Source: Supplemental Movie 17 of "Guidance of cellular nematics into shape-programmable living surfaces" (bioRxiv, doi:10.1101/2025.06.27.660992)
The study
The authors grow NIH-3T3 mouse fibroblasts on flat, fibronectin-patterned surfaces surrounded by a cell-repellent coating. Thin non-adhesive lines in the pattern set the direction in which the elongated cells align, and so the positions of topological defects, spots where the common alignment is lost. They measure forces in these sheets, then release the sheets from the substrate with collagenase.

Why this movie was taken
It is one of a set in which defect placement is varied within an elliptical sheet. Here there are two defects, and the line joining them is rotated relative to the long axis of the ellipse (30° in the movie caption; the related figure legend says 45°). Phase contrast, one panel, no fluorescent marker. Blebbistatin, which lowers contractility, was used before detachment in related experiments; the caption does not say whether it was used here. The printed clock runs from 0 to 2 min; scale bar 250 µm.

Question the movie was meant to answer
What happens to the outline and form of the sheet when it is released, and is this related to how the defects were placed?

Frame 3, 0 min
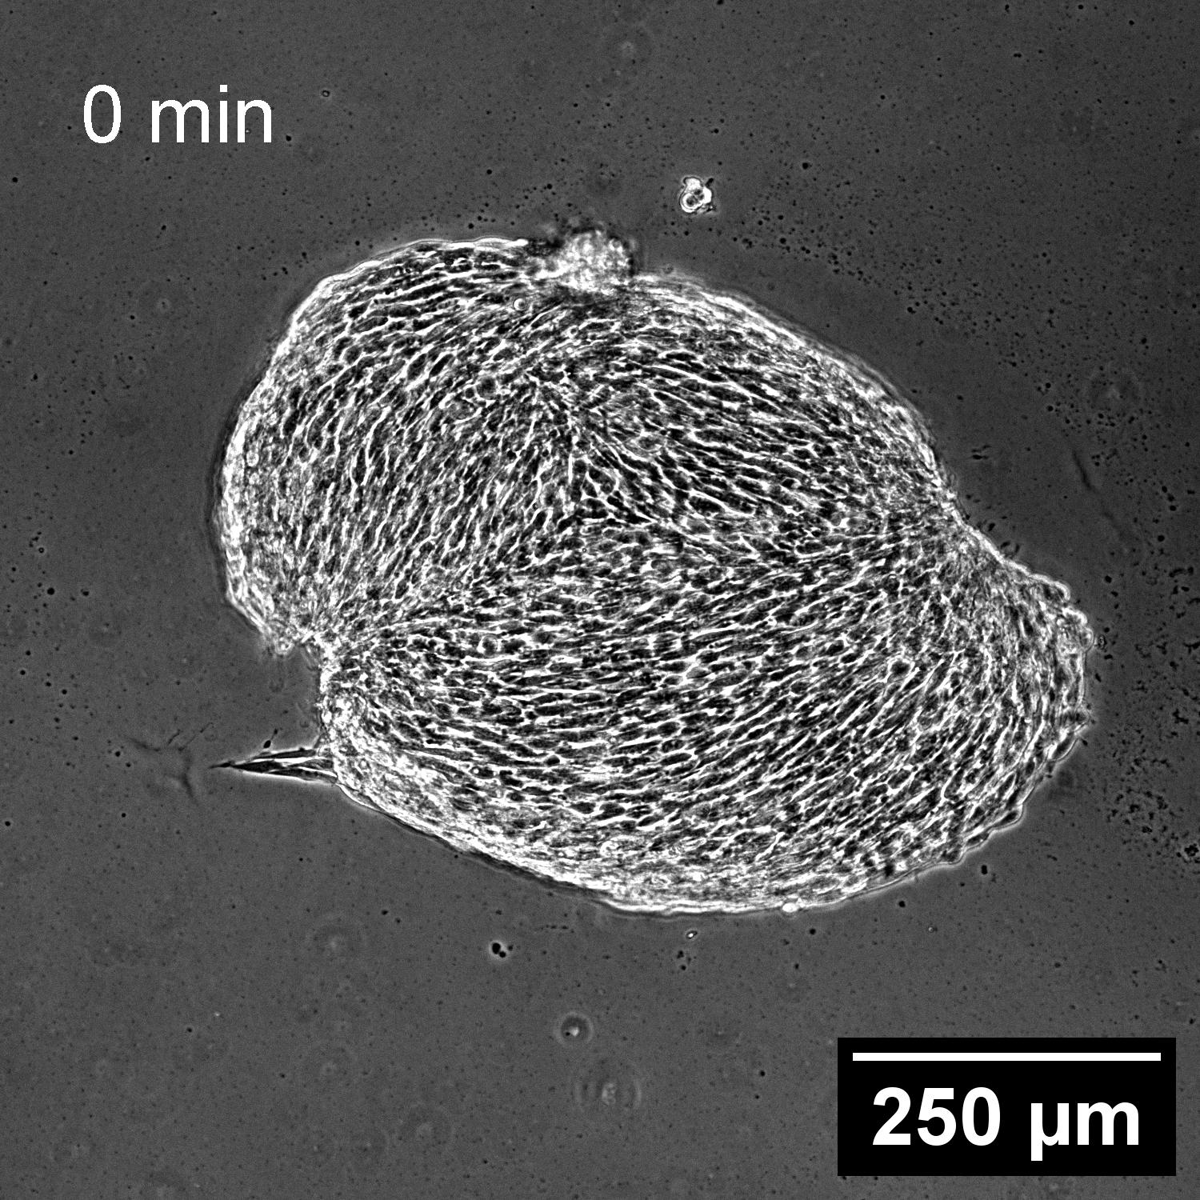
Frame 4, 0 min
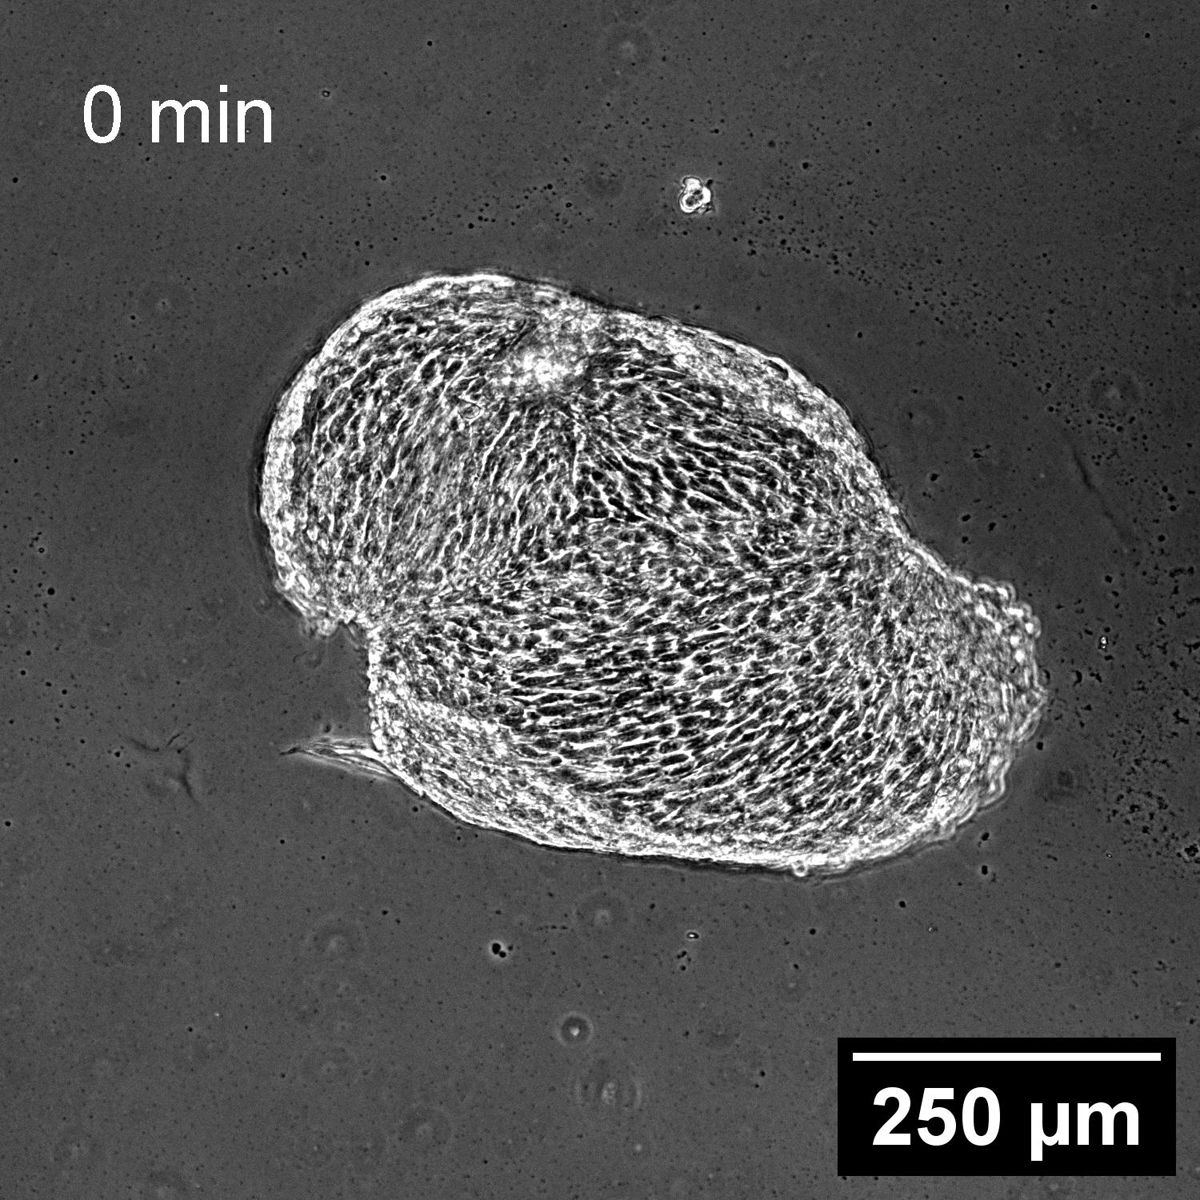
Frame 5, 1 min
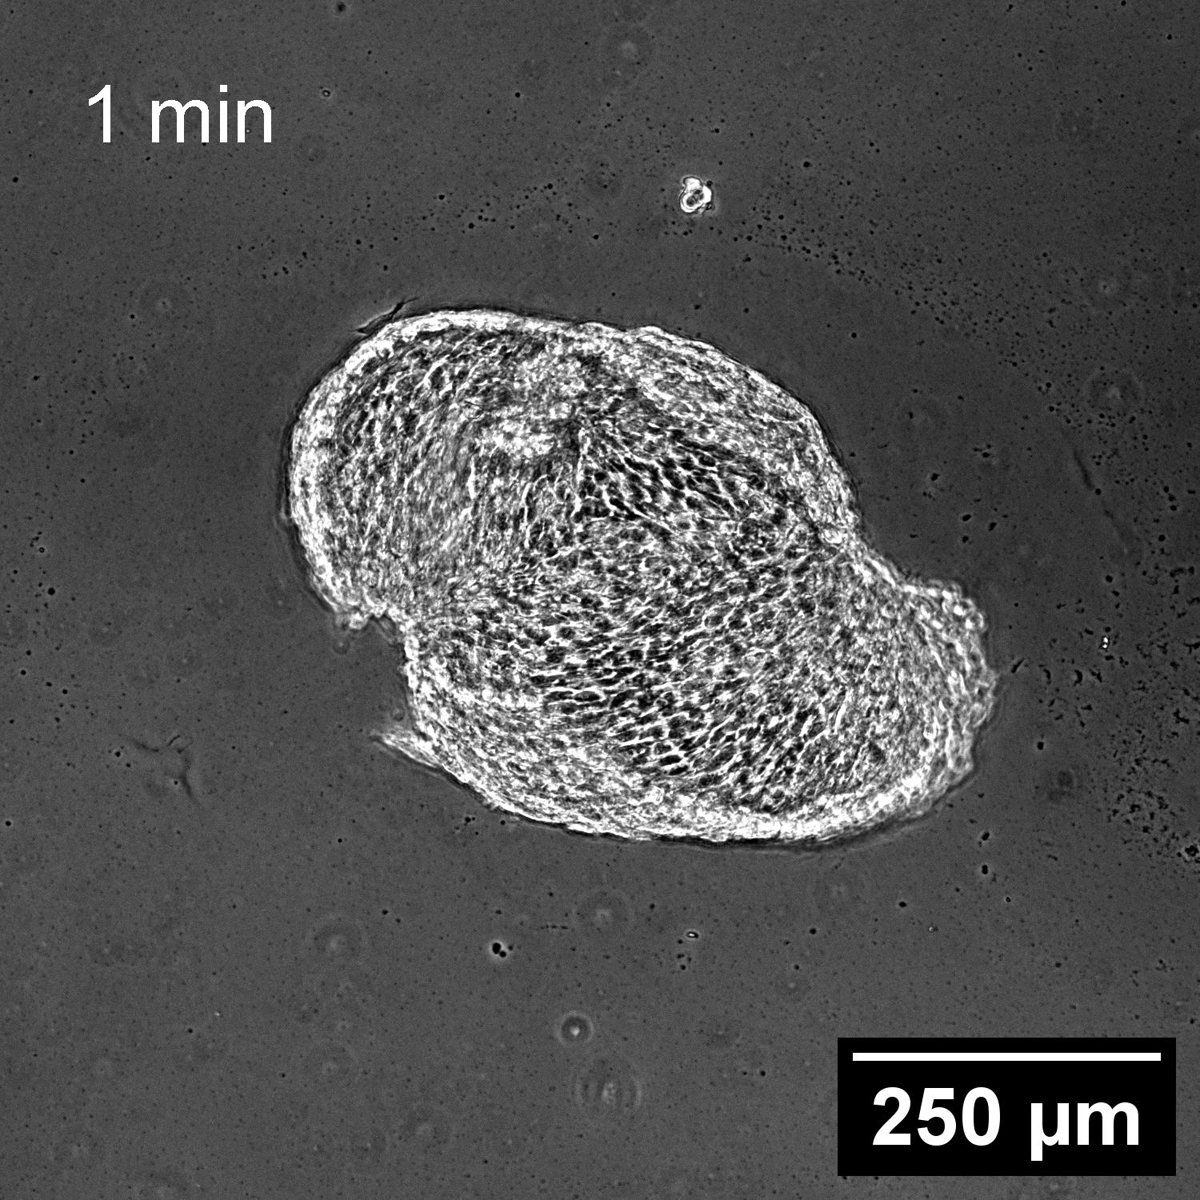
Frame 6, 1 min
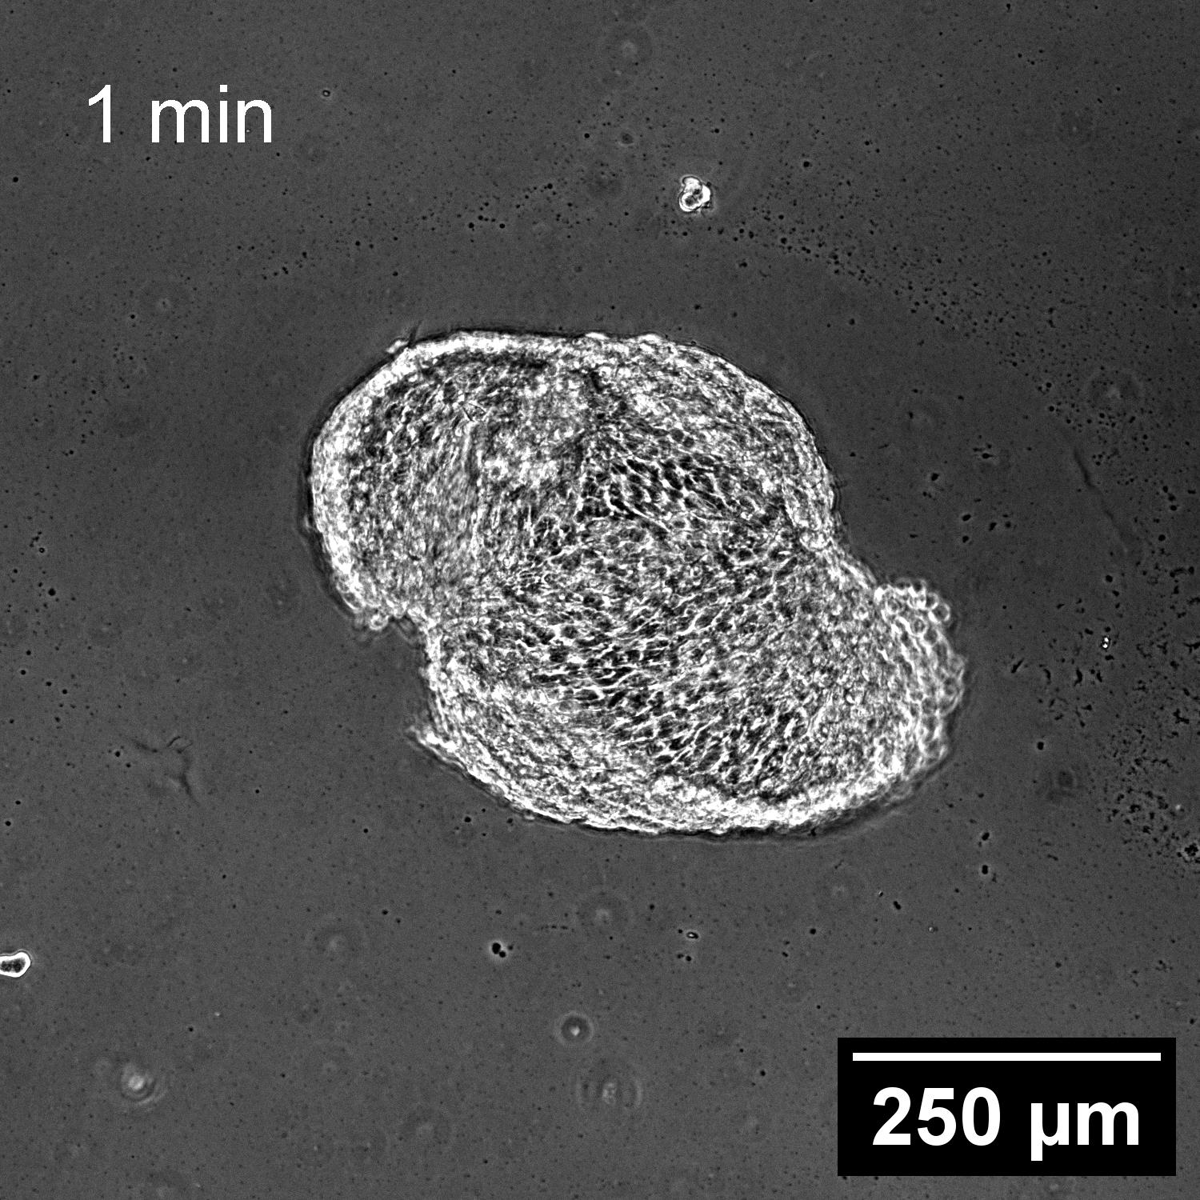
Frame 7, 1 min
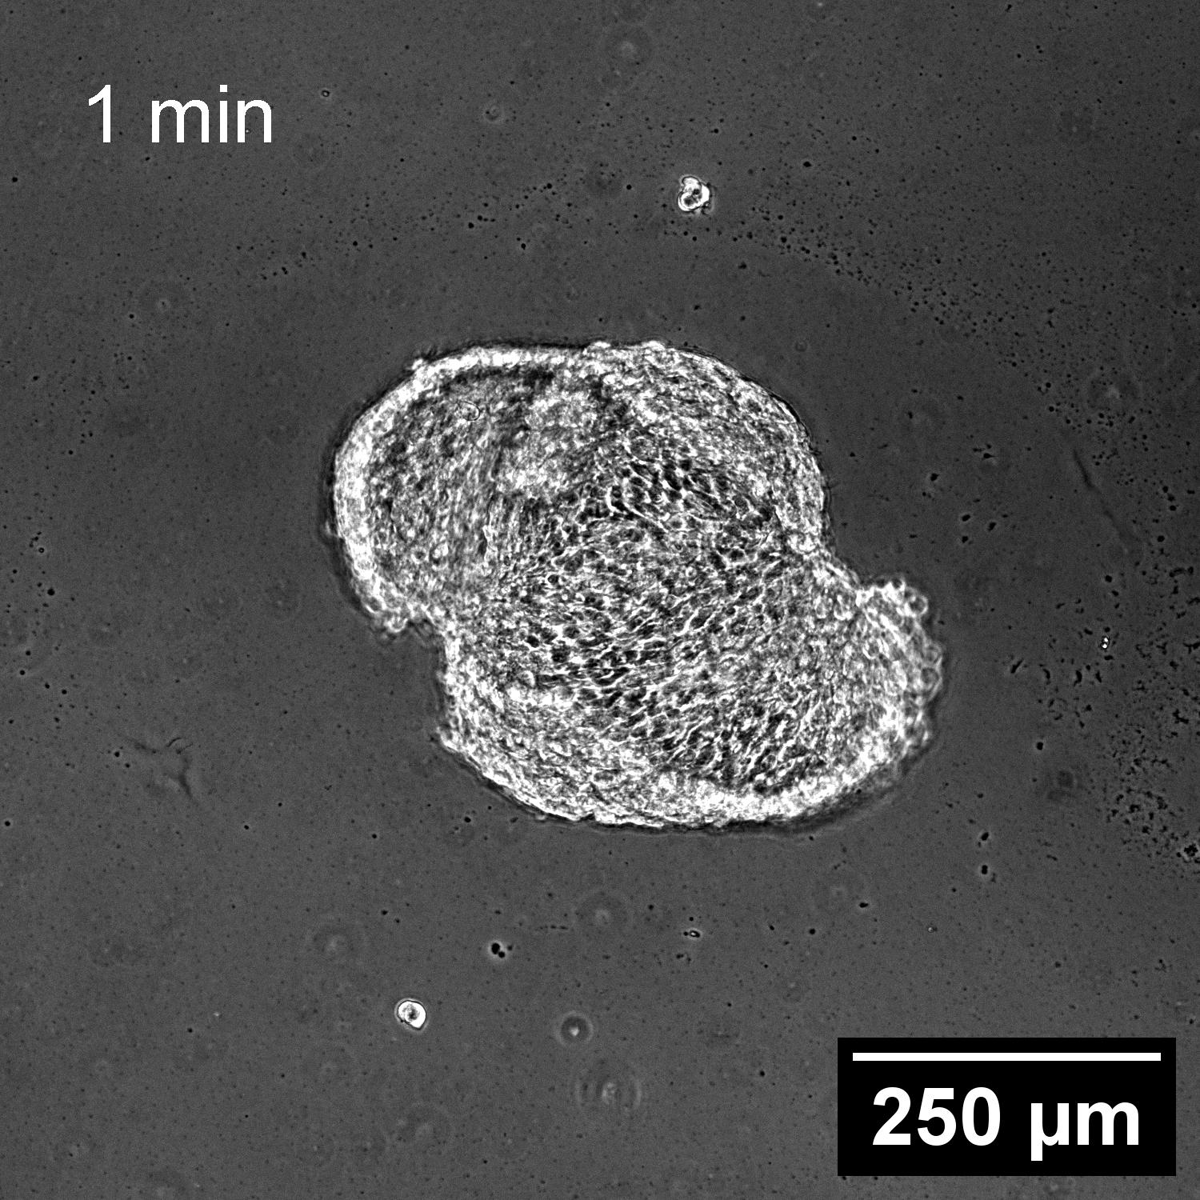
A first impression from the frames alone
The rim shows two curling modes arranged with a handed, two-fold order around the notches. Seen: going counterclockwise from either notch one meets a broad overlapping flap, and going clockwise one meets a lobe edged by a narrow bright rim. The pattern roughly repeats after a half turn and is not mirror-symmetric. Inference: the tilt of the defect line relative to the ellipse may be enough to give the released sheet a handed form, without cell-level chirality. The flaps also lie mainly on the flatter flanks and the narrow rims round the more curved ends, so edge curvature could select the mode by itself. The clump and uneven release are other possible causes.

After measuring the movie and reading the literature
Tilted defects, handed folds in one sheet
In the one fibroblast sheet filmed with its two alignment defects tilted off the ellipse axis, release gave a pinwheel-like form, with wide bands on two opposite flanks and narrow rims on the other two lobes; the cell pattern was already handed before release, but whether the tilt caused the handed form was not tested by experiment.

This rests on one sheet. No sheet with the opposite tilt, no tilted circle, no replicate and no height stack was available, so the cause is inferred.

A fibroblast sheet pulls hardest along its cells. If the two points where alignment fails lie off the long axis of an ellipse, the flat sheet already lacks mirror symmetry. Here the cell pattern before release matches itself after a half turn (0.79) better than after reflection in either ellipse axis (0.44, 0.45); a sheet with defects on the axis scores 0.97 on all three. The defect line is tilted about 18° and the mean cell direction is 21°, less than the 30° or 45° printed.

After release the two defect sites become notches at about 10° and 197°. In 6 of 6 frames (5-10), wide bands of 58-80 µm lie on the upper-right and lower-left flanks and narrow ones of 23-34 µm edge the other lobes. Counterclockwise from each notch comes a wide band, then a narrow one. Half-turn correlation of width is 0.70-0.84 and does not exceed 0.27 in two untilted sheets after frame 1.

Some measurements went the other way. A raw brightness map showed no half-turn order in 8 of 8 frames. Width alone always has an equally good mirror. With outline and width combined, a mirror fits better in frames 3-5; the half turn wins marginally in frames 6-7 and clearly only in frames 8-10, when the best mirror has dropped to 0.70-0.58 against 0.82-0.86. The halves are also unequal.

Does tilt suffice? The authors' elastic-shell simulation of tilted defects ends with front and back rims that do not coincide, unlike their untilted shells. That supports a handed form from geometry, but its rim bends smoothly and shows no two modes. Edge curvature alone is less likely, since the 90° sheet lacks paired flank flaps, but it may act with notch position. Uneven release, a tether, a clump and an extra defect pair may explain the unequal halves, and with one sheet they cannot be excluded as part of the cause. That the bands are folded tissue is inferred.

Fig. 5G prints these frames and a simulated shape; the text says only that the angle influences the form, and I found no remark on handedness. Supplement figure pages were not opened. The nearest paper opened, PMC13274700, shows the same contraction principle in other patterns, and chiral shapes from misoriented directors are an established subject in liquid crystal networks (not opened). This is an unremarked, symmetry-expected case of a known kind.

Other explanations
1. Edge curvature alone sets flap or rim (about 12% as sole cause). For: the flaps lie on flatter flanks. Against: in Movie 19 (1 sheet, same ellipse shape, 90° defects) frame 4 has 44, 51 and 40 px in three quadrants and one wide band beside the lower defect (119 px), with no paired flank flaps. The authors argue from random-defect sheets against a major effect of outline. Curvature acting together with notch position remains possible and is not separated here.
2. Uneven release, tether or clump (about 15%). For: release starts at the left notch, a tether holds the lower left in frames 3-5, the clump rides on the upper rim, the left flap is larger. Against: a second flap forms on the far side. With one sheet this cannot be excluded.
3. Extra ±1/2 pair near (575,415) and (585,505) px, about 5%. It has no partner at the lower left, so it cannot by itself make two flaps.
4. Cell-level chirality (about 3%). Not needed, but not excluded with one tilt sign.
5. Optical halo or thickening without folding. Bands carry cell texture and persist in frames 5-10, so a halo is unlikely; thickening without folding is untested.

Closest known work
Nearest paper opened: PMC13274700 (passages). Same: NIH-3T3 sheets with patterned alignment contract most along the director on detachment and take programmed 3D shapes. Different: +1/-1 arrays, bend and splay; searches for 'chiral' and 'handed' gave no passage on handed shape, and no tilted pair in an ellipse was seen. It cites Guillamat et al. as concurrent. What is left as new: only the measured handed, two-width rim order in one tilted sheet.
PMC9844985 (opened in passages): active nematic shell theory, closed axisymmetric shells, chiral effects not considered.
Not opened, abstract openings only: PMC13472123, review of chiral morphing in liquid crystal networks that names geometric misorientation, the closest known kind; PMC5368972, director-encoded chiral shapes in thin nematic networks; PMC4893188, in-plane directors encoding Gaussian curvature; PMC3521028, cell-traction origami.
Recalled, not tested: seed-pod and ribbon work where shrinkage oblique to the long axis gives a handed strip.

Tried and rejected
A brightness polar-map correlation gave no C2 in 8 of 8 frames although two broad bands are visible in its own polar plot; it was replaced by traced band width, a change made after seeing the result. Width alone was rejected as proof of handedness because its best mirror is at least as high as C2; outline and width were then tested together. Movie 21's lower-right panel, roughly the opposite tilt, was considered as a mirror test but rejected as off-centre; it forms one diagonal crease and a heart shape, so it gives no support to a mirrored pattern. Movie 9 was not measured because most of the sheet leaves the focal plane and tips.

